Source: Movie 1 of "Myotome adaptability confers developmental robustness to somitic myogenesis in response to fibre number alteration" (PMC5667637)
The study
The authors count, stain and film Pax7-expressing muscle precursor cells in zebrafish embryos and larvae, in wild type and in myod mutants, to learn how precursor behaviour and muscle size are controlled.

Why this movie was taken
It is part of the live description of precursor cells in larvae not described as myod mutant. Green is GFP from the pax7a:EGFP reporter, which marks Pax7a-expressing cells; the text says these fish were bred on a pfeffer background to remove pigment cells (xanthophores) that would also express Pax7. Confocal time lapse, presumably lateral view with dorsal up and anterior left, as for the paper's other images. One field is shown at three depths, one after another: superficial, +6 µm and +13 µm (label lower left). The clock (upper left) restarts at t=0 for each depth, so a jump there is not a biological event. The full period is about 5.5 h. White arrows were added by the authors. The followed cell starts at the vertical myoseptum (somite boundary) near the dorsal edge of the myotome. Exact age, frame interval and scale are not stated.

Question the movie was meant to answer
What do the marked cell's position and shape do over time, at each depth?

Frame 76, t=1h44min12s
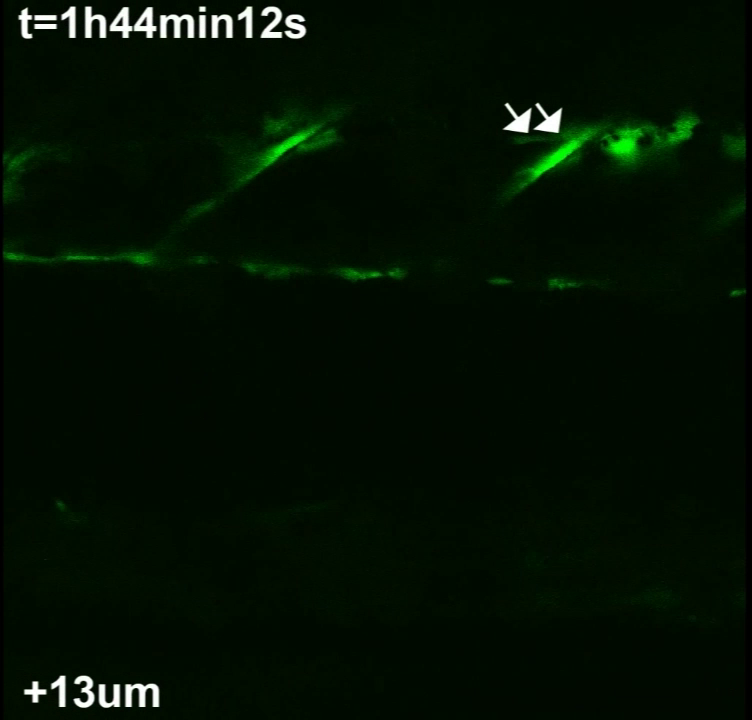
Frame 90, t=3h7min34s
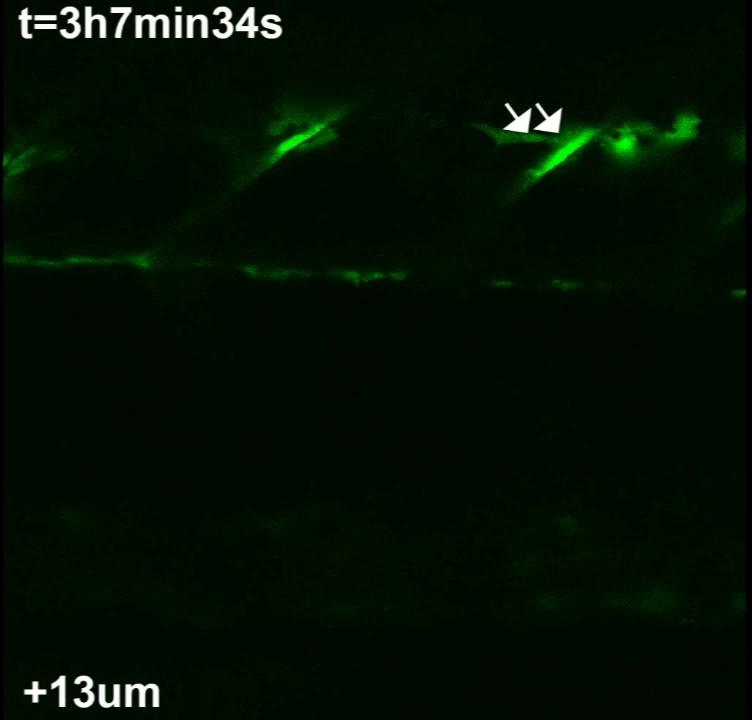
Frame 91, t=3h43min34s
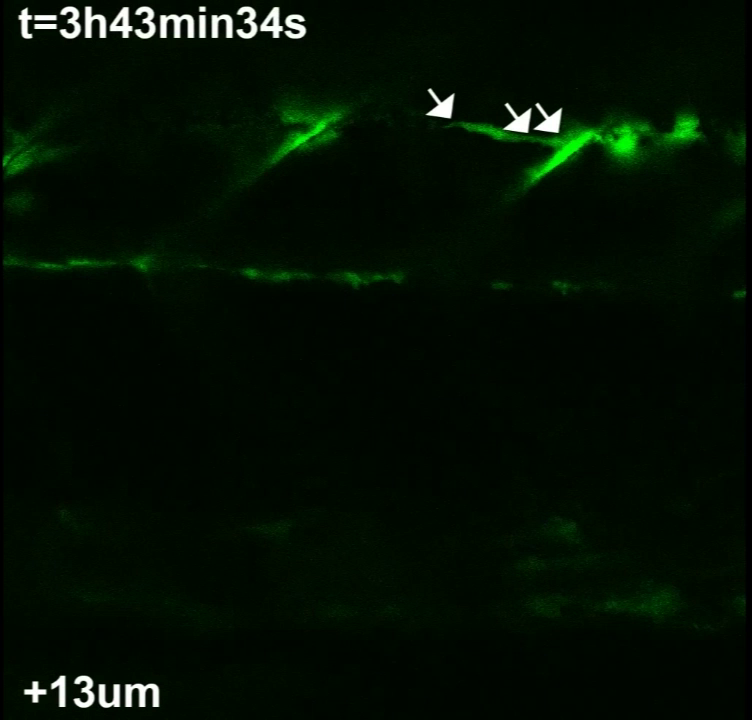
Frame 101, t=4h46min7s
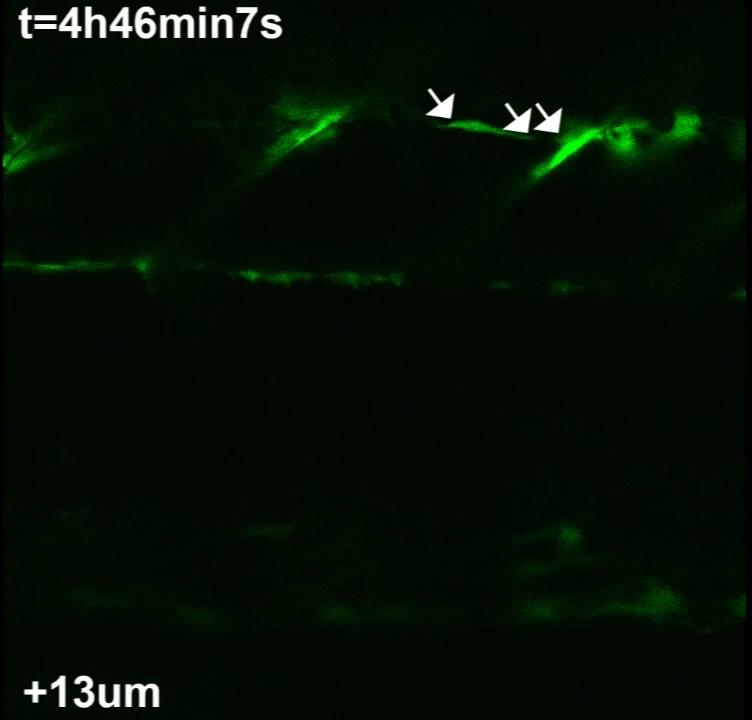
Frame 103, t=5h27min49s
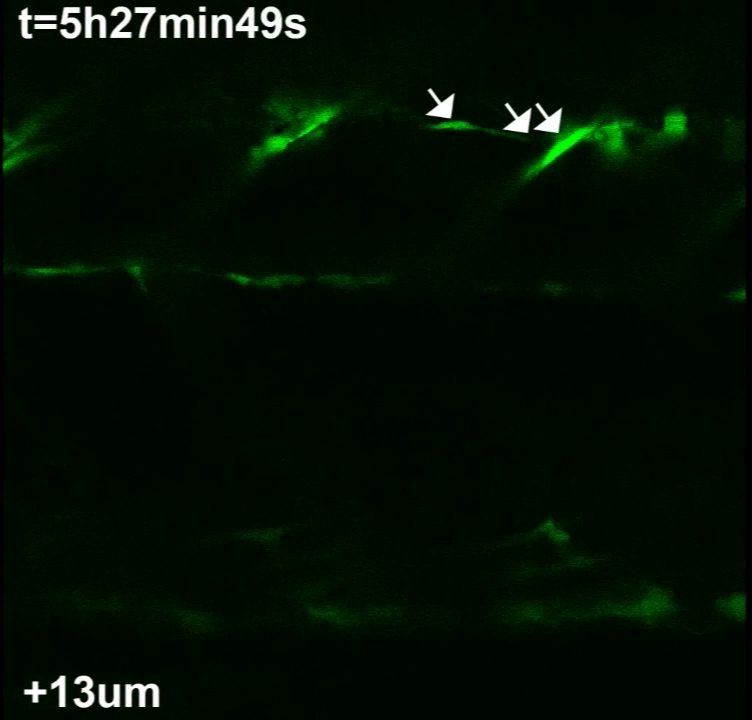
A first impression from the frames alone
One precursor leaves the somite boundary while its bright neighbour stays. The labelled arm narrows to a neck, a gap to the myoseptum is present by 4h26, and a separate bipolar spindle persists to 5h28. Field pattern and ventral-edge label change little across the break, so focus drift is a poor explanation for it. The strongly labelled strip on the same myoseptum keeps its length and position, and no precursor visibly leaves another boundary. Movement of pax7a:EGFP cells from vertical myosepta is known. What is unexplained is why one cell goes while an adjacent cell on the same matrix stays, which would favour individual state over a shared signal. This is a single example.

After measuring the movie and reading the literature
One muscle precursor detaches; boundary label stays
In one movie of a live fish larva, one muscle precursor cell appears to pull off the boundary between two muscle blocks while other labelled material stays there; the movie was made to show this, the paper already says most such cells stay put, and nothing in it shows why this one left.

Muscle precursors in a zebrafish larva lie along the boundaries between muscle blocks, and a few enter the muscle. This movie was made to show one doing so: 1 cell, at 1 of 3 dorsal boundaries in view, in 1 movie. What could not be tested comes first. There is no stack, no nuclear or state marker and no second movie, so a hidden tether, the identity of the neighbours and the cause all stay open.

At the deepest plane an arm grows anteriorly, its body follows, and the rear link fades. As a fraction of spindle brightness, the weakest visible point between cell and boundary is 0.70 at 3h08, 0.41 at 3h44, 0.12 at 4h05, 0.05 at 4h26 and 0.04 at 4h46, while the spindle itself does not dim (images).

Several measurements go against a clean reading. If the authors' arrows are treated as bright, a path of 33 to 80 grey levels remains possible beneath them. The plane drifts toward the shallower view, and a dim fan on the next boundary loses 43% over frames 91 to 97, when the link loses 88%. The file is spliced between frames 90 and 91, and only five time points are real. A fixed-threshold gap wrongly split the dim arm at frame 79. Against that, the ventral field holds to 1-2% per step, so drift alone is unlikely.

The claim that an adjacent cell stays is weaker than stated. The strip is saturated and unresolved; its core persists but its area above a fixed level falls from 557 to 301 pixels by frame 100. The other two boundaries carry processes.

The paper reports the event in its caption and text, plots few movers and many stayers in Fig. 4B, and shows further leaving cells in Fig. 4A and 4D. Figs 2, 3, 7, 8, S4, S6 and S7 give the regions, counts and drug effect. Knappe and colleagues had already written that most cells at the myosepta remain while occasional ones enter. Detachment after a stabilised protrusion is known after injury.

One departure does not favour individual state over a shared signal. A threshold on a common signal, position, chance timing and prior commitment all predict it. Mixed states on one boundary in fixed tissue make commitment plausible, but this movie does not test it. What is left as new is one approximate timing of rear release. The main event is real, ordinary and already in the source paper.

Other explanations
1. Focus drift makes a false break. For: drift toward the +6 um view and a dim control fading 43%. Against: the joining path falls 88% over 91-97 while the ventral field holds to 1-2% per step and spindle peak is unchanged. Likelihood 0.06. 
2. Remaining tether out of plane or hidden by arrows. For: worst-case path 33-80 under the arrows, single plane. Against: the visible tail tapers to a free end. Likelihood 0.15. 
3. Individual state before departure. For: mixed Pax7 and Myogenin states on one myoseptum in fixed tissue, Fig. 5D; different precursor kinds in wounds, PMC4920144. Against: no state marker here. About 0.4 as a contributor. 
4. Local or shared signal with a threshold, or position. For: BIO lowers deep central pax7a+ cells (Fig. 8B) and the Discussion argues for local control; the cell sits at the dorsal corner. Against: not tested for a single cell. About 0.4. 
5. Chance timing. For: a 5.5 h window; most cells move little in 12-14 h. Against: not tested. About 0.5. 
Rivals 3-5 can coexist; n=1 departure cannot separate them.

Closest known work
Nearest besides the source: PMC4548158 (Knappe 2015, opened). Uninjured 3 dpf pax7a:eGFP larvae: cells at vertical myosepta 'could occasionally be observed moving into the middle of the myotome, although the majority of the cells remained at the myosepta', processes first. Same finding; left over here is only one timing of rear release. 
PMC5667637 (source, opened): same movie and event, few movers and many stayers; no release time in what I read. 
PMC10508982 (opened): after injury some cells stabilise protrusions and detach from the myoseptum from 6 h; injury, 7 dpf. 
PMC4920144 (opened): pax7a and pax7b precursor diversity in wounds; one dual-labelled cell leaves the vertical myoseptum. 
PMC8505724 (abstract only): Notch prevents muSC proliferation at the vertical myoseptum.

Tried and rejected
First strip line profile used wrong coordinates and read background; replaced by area and end row. Column-maximum neck mixed in strip light; replaced by the best-path minimum. Fixed-threshold gap gave a false gap at frame 79, so I now rest on the ratio to spindle peak. My earlier statement that this measure always reads joined when the cell is joined held for the path, not for the gap width. Focus drift as sole cause tested and judged unlikely. Other boundaries searched by eye: no completed release.

